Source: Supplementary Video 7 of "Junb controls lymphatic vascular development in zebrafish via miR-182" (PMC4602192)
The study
The authors inject morpholinos or CRISPR guide RNAs into one- to two-cell zebrafish embryos to reduce Junb or miR-182, and test what these do in the development of trunk vessels. Embryos come from the Tg(fli1:EGFP)y1 vessel reporter line.

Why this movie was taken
It is one of a set filming blood flow in the trunk of living embryos at 72 hours post fertilization, made to examine the circulation and the intersegmental vessels. This embryo received miR-182-5MM-MO, a morpholino with five mismatches to the miR-182 sequence, used as the specificity control for the miR-182 morpholino (12 ng in the related figure). It is a single panel that looks like transmitted light; no fluorescent marker is apparent in the frames. The printed clock runs from 00:00:00 to 00:00:05, apparently about 5 s. Scale and orientation are not stated for the movie; the related still images are lateral views, dorsal up, anterior left.

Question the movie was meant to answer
What does blood flow in the trunk look like in an embryo given this control morpholino?

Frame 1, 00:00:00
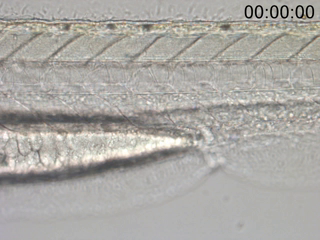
This is the trunk circulation of a 3-day-old zebrafish, around the vent. The yolk extension tapers to an end at the notch in the ventral fin fold where the gut opens, and the chevron-shaped muscle segments point toward the head, which fits anterior left and dorsal up. The oblique myosepta mark segment boundaries, along which intersegmental vessels normally run. The large vacuolated cells of the notochord, outlined by their arched borders, form the stiff axial rod. The dorsal aorta should lie just beneath it, with the cardinal vein below, continuing behind the vent as the caudal vein.

At this age the heart normally drives red cells tailward in pulses through the aorta. Blood returns headward through the vein, while intersegmental arteries and veins link the two around each segment.

The experiment asks whether this circuit works after injection of a mismatched morpholino, which should leave miR-182 largely active, so that defects with the matched morpholino can be attributed to its target.

The trunk looks well formed, with regular segments and an intact notochord and fin fold. Refractile grains in the vessel zone below the notochord, especially behind the vent, probably include blood cells. One still cannot show whether they are moving; displacement in later frames must establish flow.

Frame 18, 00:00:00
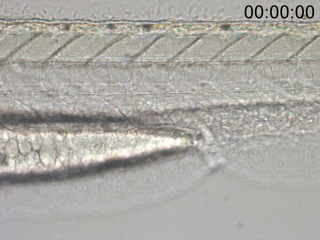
Blood circulates through all three parts of the trunk circuit: aorta, intersegmental vessels and vein. Beneath the notochord, aortic red cells start distinct, blur into a smooth streak, become distinct again, then blur once more before the clock reaches one second. Cells driven by a heartbeat probably smear within an exposure and resolve as the stream slows, so this suggests systole and diastole. When resolved, they advance tailward at about two segment lengths per second, if the clock is real time.

Blood in the cardinal vein over the yolk extension runs headward at about three to four segments per second and quickens after the first aortic blur, so the pulse seems to reach it.

Between them, single red cells descend from the dorsal vessel in the intersegmental vessel ahead of the vent and in the one just behind it, which marks both as veins. In a vessel over the yolk extension, cells climb away from the aorta, so that one is an artery. Another cell sits almost still low in the vessel just ahead of the vent. The myosepta and notochord hold still, so the blood moves rather than the body.

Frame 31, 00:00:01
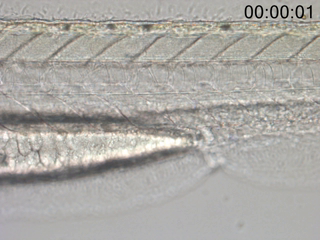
The heart delivers another beat to the aorta. Blood beneath the notochord starts as a smooth streak, resolves into separate red cells just as the clock turns to one second, and is smooth again by this frame. The cells become distinct along the visible stretch at nearly the same time. This repeat favours rhythmic slowing over chance differences in cell spacing, because a cluster of cells would enter at one end and travel through. The slow phase probably corresponds to diastole, when the stream coasts.

The pulse carries through to the vein. Over the yolk extension, headward flow speeds up just after the aorta is at its smoothest, then slows again while the aortic cells are distinct. Its cells stay resolvable, so the swing is smaller than in the aorta.

In the intersegmental vein ahead of the vent, a red cell keeps sliding down toward the cardinal vein, and new cells enter another vein over the yolk extension from the dorsal vessel. The cell low in the vessel just ahead of the vent barely moves, so perfusion is uneven between neighbours.

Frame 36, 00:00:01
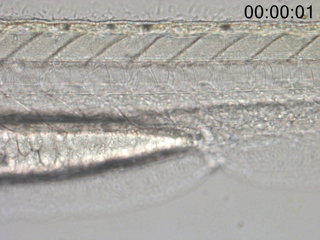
The aortic stream is slowing again as the push from the last beat fades. Red cells beneath the notochord begin this interval as a smooth streak, and by the current frame they stand out as separate grains both above the yolk extension and toward the vent. The change builds over a few frames, which suits a column of blood decelerating into diastole as the ventricle refills. The cells still advance tailward as they become resolvable.

In the cardinal vein over the yolk extension, headward flow has just sped up. The venous crest thus follows the aortic one by roughly a tenth of a second, as expected if the pressure pulse takes time to cross the small vessels and the vein.

The same push frees the red cell that had been sitting low in the intersegmental vessel just ahead of the vent. It now moves up toward the dorsal vessel, which identifies this vessel as an artery. The fixed oblique lines crossing the vessel zone are myosepta; the moving cells follow their own course between the aorta and the dorsal vessel.

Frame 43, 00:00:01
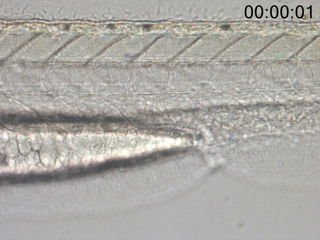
The next heartbeat is arriving in the aorta and begins to end the slow phase. Red cells beneath the notochord stay distinct for most of the interval, moving tailward, and then soften and lose contrast in the current frame above the yolk extension and, less so, behind the vent. The cells are probably accelerating as the ventricle ejects, so each travels farther during an exposure, though the stream is not yet fully smooth.

Venous flow over the yolk extension meanwhile slows, as the crest from the previous beat passes. It still runs headward at more than two segments per second, at least as fast as the aorta in its slow phase, so the vein is steadier than the artery but not sluggish.

The intersegmental vessels show the same difference. In the artery just ahead of the vent, the red cell that had climbed nearly halts during the slow phase, and a second cell enters from the aorta behind it. In the vein just behind the vent, a cell keeps descending. Arterial intersegmental flow thus waits on the beat more than venous flow does.

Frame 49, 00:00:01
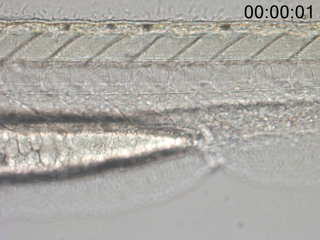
The aorta passes its ejection peak and heads into another slow phase. Red cells beneath the notochord begin as a fading stream, are smoothest early on, then separate into grains that are still sharpening in the current frame.

The timing says something about the heart. This is the third slow phase since the clock turned to one second, and that second has not ended. Two full cycles fit within it, so if the clock runs in real time, the ventricle beats about twice a second, or near 120 per minute. That is on the slow side: wild-type embryos three days old averaged about 147 per minute at 22 °C in one study (PMC2291041) and about 171 in a warmer one (PMC13262856). A cool stage or anaesthetic could account for it, so mild slowing cannot be excluded.

The ejection also shows downstream. Red cells in the intersegmental artery just ahead of the vent, nearly stalled before, move up together, and headward flow in the cardinal vein quickens just after the aortic peak. In the vein just behind the vent, a cell continues down.

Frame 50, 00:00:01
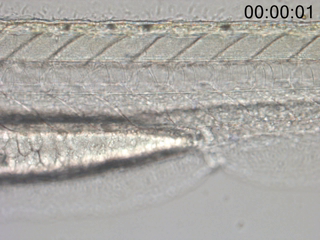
The aorta continues into its slow phase, and this brief step adds no new beat. Beneath the notochord, aortic red cells appear as grains at both moments and are sharper at the second, above the yolk extension and behind the vent. The stream is therefore still decelerating after the last ejection, which fits blood moving at moderate speed on its way into diastole.

In the cardinal vein over the yolk extension, blood is near its fast phase, running headward, because the last pulse has only just reached it. The slightly different look of the grains behind the vent over a single step says little about speed.

In the intersegmental artery just ahead of the vent, both red cells rise a little farther, and in the vein behind the vent a cell descends a little. Many bright grains between the aorta and the vein stay where they were. They belong to fixed tissue rather than to the stream, and the moving blood keeps to narrower channels.

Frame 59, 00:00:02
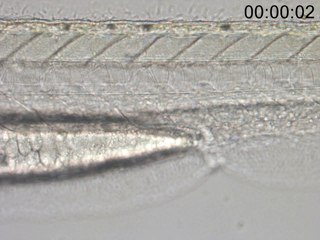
The heart's next ejection reaches the aorta, and the acceleration is clear. Red cells beneath the notochord remain separate grains as the clock turns to two seconds, then within a frame or two smear into a nearly smooth stream above the yolk extension and behind the vent. Faint grain is already returning in the current frame. The switch to fast flow is abrupt, as expected when ventricular contraction suddenly raises arterial pressure.

The aorta was also in a slow phase when the clock turned to one second, so whole beats fit roughly between the marks. The ejections fall about half a second apart, giving two beats per second if the clock is real time.

The intersegmental artery just ahead of the vent answers at once. Two red cells that had slowed are carried up, and another sweeps through most of its length during this push. The cardinal vein is in its slow phase when the ejection starts and begins to speed up at the end. In the vein just behind the vent, one cell descends and a second has entered from the dorsal vessel.

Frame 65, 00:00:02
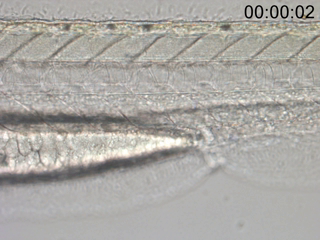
The ventricle's last push fades and the aorta coasts into another slow phase. Red cells beneath the notochord start faintly grainy in a nearly smooth stream and then separate into distinct cells that remain resolvable to the current frame, both above the yolk extension and behind the vent. Their tailward advance shortens from one moment to the next. The slowing takes a few frames, unlike the abrupt onset of ejection, perhaps because the arterial wall and the blood's momentum keep the stream moving as pressure runs down.

The cardinal vein follows a little later. Headward flow is fastest at the start of this interval, just after the aortic peak, and declines as the aorta slows. The pulse therefore survives passage to the vein, in weaker form.

In the intersegmental artery just ahead of the vent, red cells climb quickly at first and then slow, one of them already near the dorsal vessel. In the vein just behind the vent, cells keep descending at a more even pace. No beat is skipped here.

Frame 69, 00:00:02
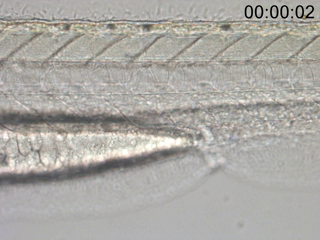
The aorta is leaving its slow phase, and its red cells are probably beginning to speed up as the next ejection arrives. Beneath the notochord the cells start as crisp grains moving tailward. By the current frame they are softer above the yolk extension, while many behind the vent can still be resolved. The stream has not become smooth, so this is at most the early part of the push.

At this point in the beat the rest of the circuit is at its slowest. In the intersegmental artery just ahead of the vent, red cells almost stop partway up, while in the vein behind the vent a cell creeps down. Headward flow in the cardinal vein is near its minimum but does not halt.

Behind the vent, several bright grains below the aorta hold their places. The moving blood keeps to a channel in the ventral part of that zone, so these grains are probably fixed. At this age the caudal hematopoietic tissue lies between artery and vein, where blood progenitors lodge, so some could be resident cells.

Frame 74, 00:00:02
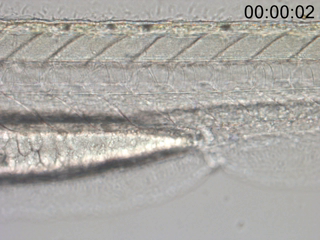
The ventricle completes this ejection, and the aorta is already starting to slow again. Beneath the notochord, red cells go from soft grains to a nearly smooth, lengthwise streak over the middle of the interval. By the current frame grains are reappearing behind the vent and above the yolk extension. Blood probably passed through peak systolic speed and is now decelerating, though the cells are not yet as crisp as in the earlier slow phases.

This is the second ejection since the clock turned to two seconds in a slow phase, so nearly two cycles again fit within one clock second. The heart of this control embryo is probably keeping a steady rhythm.

The push reaches the smaller vessels and the vein. Red cells that had stalled in the intersegmental artery just ahead of the vent move up again. In the cardinal vein, headward flow rises from its slowest toward its fastest, lagging the aortic peak slightly. In the intersegmental vein behind the vent, a cell continues down.

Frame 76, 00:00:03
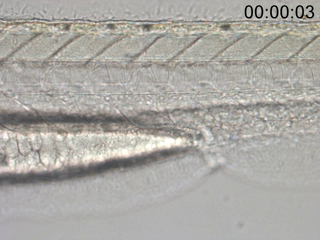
The aorta settles back into its slow phase as the last ejection runs down. Beneath the notochord, red cells that were only starting to reappear now stand out as separate, rounded grains, both above the yolk extension and behind the vent. The heart is probably in diastole, with blood still carried slowly tailward.

The aorta has now been slow at three successive turns of the clock, with two ejections resolved across the latest second. That favours a steady rhythm near two beats per second, if the clock is real time.

The cardinal vein is out of step with the aorta: its headward flow is near its fastest while the aorta slows, because the pulse arrives there late. In the intersegmental veins, including the one just behind the vent, red cells keep sliding down toward the cardinal vein. The sharp oblique lines crossing the aorta have not moved, as expected of myosepta.

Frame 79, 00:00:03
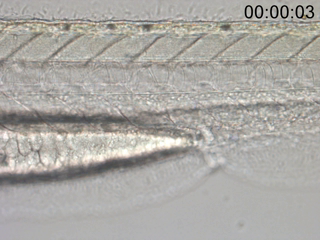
The aorta stays in its slow phase, and its blood keeps moving. Red cells beneath the notochord remain separate grains throughout, above the yolk extension and behind the vent. Over the latest step they shift tailward together, at roughly two segment lengths per second if the clock is real time. Blood therefore still moves onward in diastole rather than stopping.

In the dark band along the dorsal side of the yolk extension, the texture streams headward. This is the posterior cardinal vein, carrying blood toward the heart, and its flow has dropped back toward its slow phase.

In the intersegmental artery just ahead of the vent, one red cell reaches the dorsal end as another begins to climb from the aorta. In the vein just behind the vent, a cell moves down. The next ejection has not visibly arrived.

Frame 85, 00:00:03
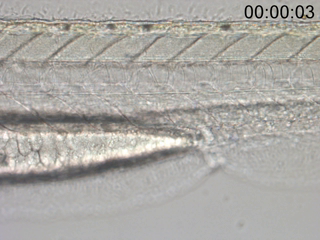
The ventricle's next ejection reaches the aorta, ending the slow phase that spanned the turn to three seconds. Red cells beneath the notochord start as separate grains, soften, then merge into a nearly smooth stream that lasts to the current frame, both above the yolk extension and behind the vent. Their outlines are lost because they are probably now moving too far within each exposure to be resolved.

The intersegmental artery just ahead of the vent shows the push most plainly: a single red cell that was rising slowly from the aorta is swept up through a large part of the vessel. In the vein behind the vent, one cell descends and another has just entered from the dorsal vessel. The cardinal vein starts this interval at its slowest and quickens headward only at the end, so the venous pulse trails the arterial one.

The dark boundary below the aorta does not visibly shift as the stream speeds up. Any stretch of the wall is too small to see here, so elastic recoil as the source of diastolic flow remains an inference.

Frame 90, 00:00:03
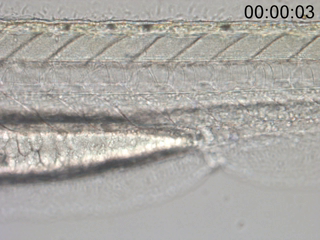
The ventricle's push fades and the aorta coasts back into its slow phase, completing another beat. Red cells beneath the notochord begin in a nearly smooth stream, then turn grainy and end as separate cells, both above the yolk extension and behind the vent. Both stretches become grainy together, as expected if falling pressure slows the whole column of blood. As the cells resolve, the distance they advance tailward shrinks from one moment to the next, which shows the deceleration directly.

The same slowing appears in the intersegmental artery just ahead of the vent, where the red cell that had been swept up now climbs less with each moment. In the vein behind the vent, cells go down at a good pace, one close to leaving for the cardinal vein. The cardinal vein is at its fast phase, since its pulse peaks just after the aorta's, and its cells stay resolved even then. The aorta must therefore exceed venous speed at systole, because its cells smear and those in the vein do not.

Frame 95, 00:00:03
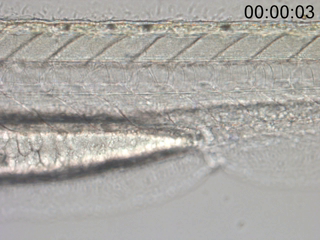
The ventricle ejects again, and the aorta switches from slow to fast flow. Red cells beneath the notochord remain separate grains moving tailward for most of the interval, then lose their outlines and become a nearly smooth stream in the current frame, both above the yolk extension and behind the vent. The abrupt onset again suits contraction suddenly raising aortic pressure. This is the second ejection since the clock turned to three seconds, so the rhythm still fits about two beats per second if the clock is real time.

Before the push, the circuit idles. In the intersegmental artery just ahead of the vent, the red cell climbs only slightly. In the cardinal vein, headward flow falls to its slow phase, though it never stops. In the intersegmental vein behind the vent, a cell nears the vessel's ventral end and others follow it down.

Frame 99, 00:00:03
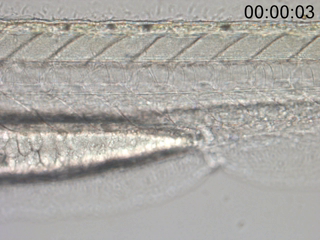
The ventricle's ejection holds the aorta in its fast phase for most of this interval. Red cells beneath the notochord stay merged in a smooth stream behind the vent and above the yolk extension. In the current frame streaks and grain return in both stretches, so the blood is probably starting to decelerate.

The push carries the red cell in the intersegmental artery just ahead of the vent farther up, and new cells enter that vessel from the aorta. Headward flow in the cardinal vein quickens at the end. In the vein just behind the vent, the leading cell reaches the ventral end, where this vessel empties into the cardinal vein.

Behind the vent, blood runs in a channel that divides around an island of still tissue. There, a small star-shaped body holds its place. It is probably a resident cell of the tissue around the vein, though its identity cannot be read from this contrast.

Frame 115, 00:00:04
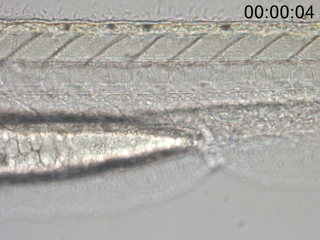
The aorta passes through one slow phase, a full ejection, and into another slow phase. Beneath the notochord, red cells lose the last of their streaking and separate into distinct grains as the clock turns to four seconds. They then merge above the yolk extension and behind the vent into a stream as smooth as at earlier peaks, and are crisp again by the current frame. The beat is therefore not weaker than its predecessors.

Counting two ejections during the previous clock second and one since, the heart still holds about two beats per second.

The intersegmental vessels are busier. Several red cells enter the artery just ahead of the vent; they nearly stall in the slow phase and move up together with the ejection. Two cells descend the vein behind the vent, speeding up briefly after the beat, and a cell enters the vein farther ahead after a long gap without any. Red cells thus come in groups and gaps, so an empty interval does not mean a blocked vessel. The star-shaped body beside the caudal vein stays in place, strengthening its reading as a resident cell.

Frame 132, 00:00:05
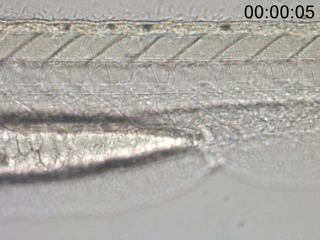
The ventricle delivers one more full beat, and the aorta goes from slow flow through ejection and back to slow flow. Red cells beneath the notochord start as distinct grains and merge into a nearly smooth stream before the clock turns to five seconds. They then regain their grain, and by the current frame they are still resolved behind the vent but softening again above the yolk extension, perhaps as the next push begins. This is the second ejection in that clock second, so the rhythm is still near two beats per second if the clock is real time.

The cardinal vein repeats its smaller pulse: headward flow is slow as the ejection starts, rises just after, and falls again. In the intersegmental artery just ahead of the vent, a train of red cells climbs to the dorsal vessel. In the veins ahead of and behind the vent, cells descend, and one leaves at the ventral end.

This control embryo thus kept a regular aortic pulse, headward venous return and perfused intersegmental arteries and veins through the recording.

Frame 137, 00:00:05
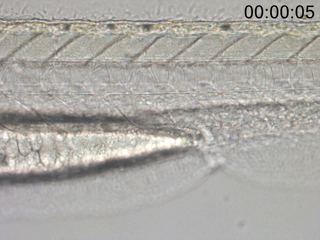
The ventricle's next ejection reaches the aorta and passes its peak. Red cells beneath the notochord begin resolved behind the vent and already soft above the yolk extension, then draw into a smooth stream in both stretches. By the current frame grain is returning in both, in step with every earlier beat, so the push is probably fading.

The last frames show the whole circuit at work. In the intersegmental artery just ahead of the vent, red cells are carried up with the ejection. In the vein behind the vent and the one farther ahead, cells move down toward the cardinal vein. Headward flow in the cardinal vein is slow as the ejection starts and then quickens, a small pulse trailing the large one in the aorta.

Below the aorta behind the vent, some bright grains hold their places while blood moves past in the channel beneath. They probably belong to fixed tissue.

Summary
The heart drives red cells tailward along the dorsal aorta beneath the notochord, and blood returns headward through the cardinal vein below it. In this control embryo the aortic stream alternated between separate grains and a smooth streak throughout the clip, with eleven ejections about half a second apart. The cells were grainy at every turn of the clock, and ejections blurred them between those turns. When resolved, they moved tailward at about two segment lengths per second, if the clock is real time. The stretches above the yolk extension and behind the vent changed nearly together, as expected of a pressure wave in one artery. Blurring began abruptly and graininess returned over several frames, which suits ventricular ejection followed by slower run-off. Venous blood over the yolk extension ran headward at about three to four segments per second, fastest roughly a tenth of a second after the aortic peak. Single red cells climbed two intersegmental arteries and descended at least four intersegmental veins. Myosepta and notochord held still, so the blood moved rather than the body. Recoil of the aortic wall, which I invoked for diastolic flow, was not visible.

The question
After this control morpholino, trunk flow forms a complete circuit: aorta, intersegmental arteries, dorsal vessel, intersegmental veins and cardinal vein. Flow is strongly pulsed in the aorta, stop-and-go in the intersegmental artery ahead of the vent, and smoother but still pulsed in the vein. Red cells are sparse and uneven in the intersegmental vessels, and some stay empty for seconds. The study's standard-control embryo and matched-morpholino embryo also show red cells moving through several intersegmental vessels, busier in the standard control. One embryo each cannot establish specificity; this movie shows that the dose did not stop trunk circulation here.

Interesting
First, the aortic rhythm was about two beats per second, with no skipped beat. By the same reading, the standard-control embryo beat about 2.6 times a second and the matched-morpholino embryo about 2.2. Published three-day averages are about 147 per minute at 22 °C (PMC2291041) and 171 in warmer medium (PMC13262856), so this heart is on the slow side. I am confident of the rhythm if the clock is real, but not of its cause; temperature, anaesthesia and individual variation are all possible. Ventricle imaging at fixed temperature in several embryos per group would test it.

Second, the venous pulse was smaller and later than the aortic one, with speed swinging by about 40 percent. A model of the two-day zebrafish trunk also has a more pulsatile caudal artery than vein (PMC10721208). I am fairly sure of the difference; small-vessel resistance and vessel compliance are guesses for its cause. Particle velocimetry with gata1:DsRed red cells would measure both waveforms.

Third, red cells in the intersegmental artery ahead of the vent nearly stopped between beats, while those in the vein behind the vent kept descending more evenly. The two lie next to each other, in line with the imperfect alternation of arteries and veins reported in wild-type trunks (PMC6737902). Counting arterial and venous vessels and red-cell transits per segment in each injection group would show whether miR-182 alters this balance.

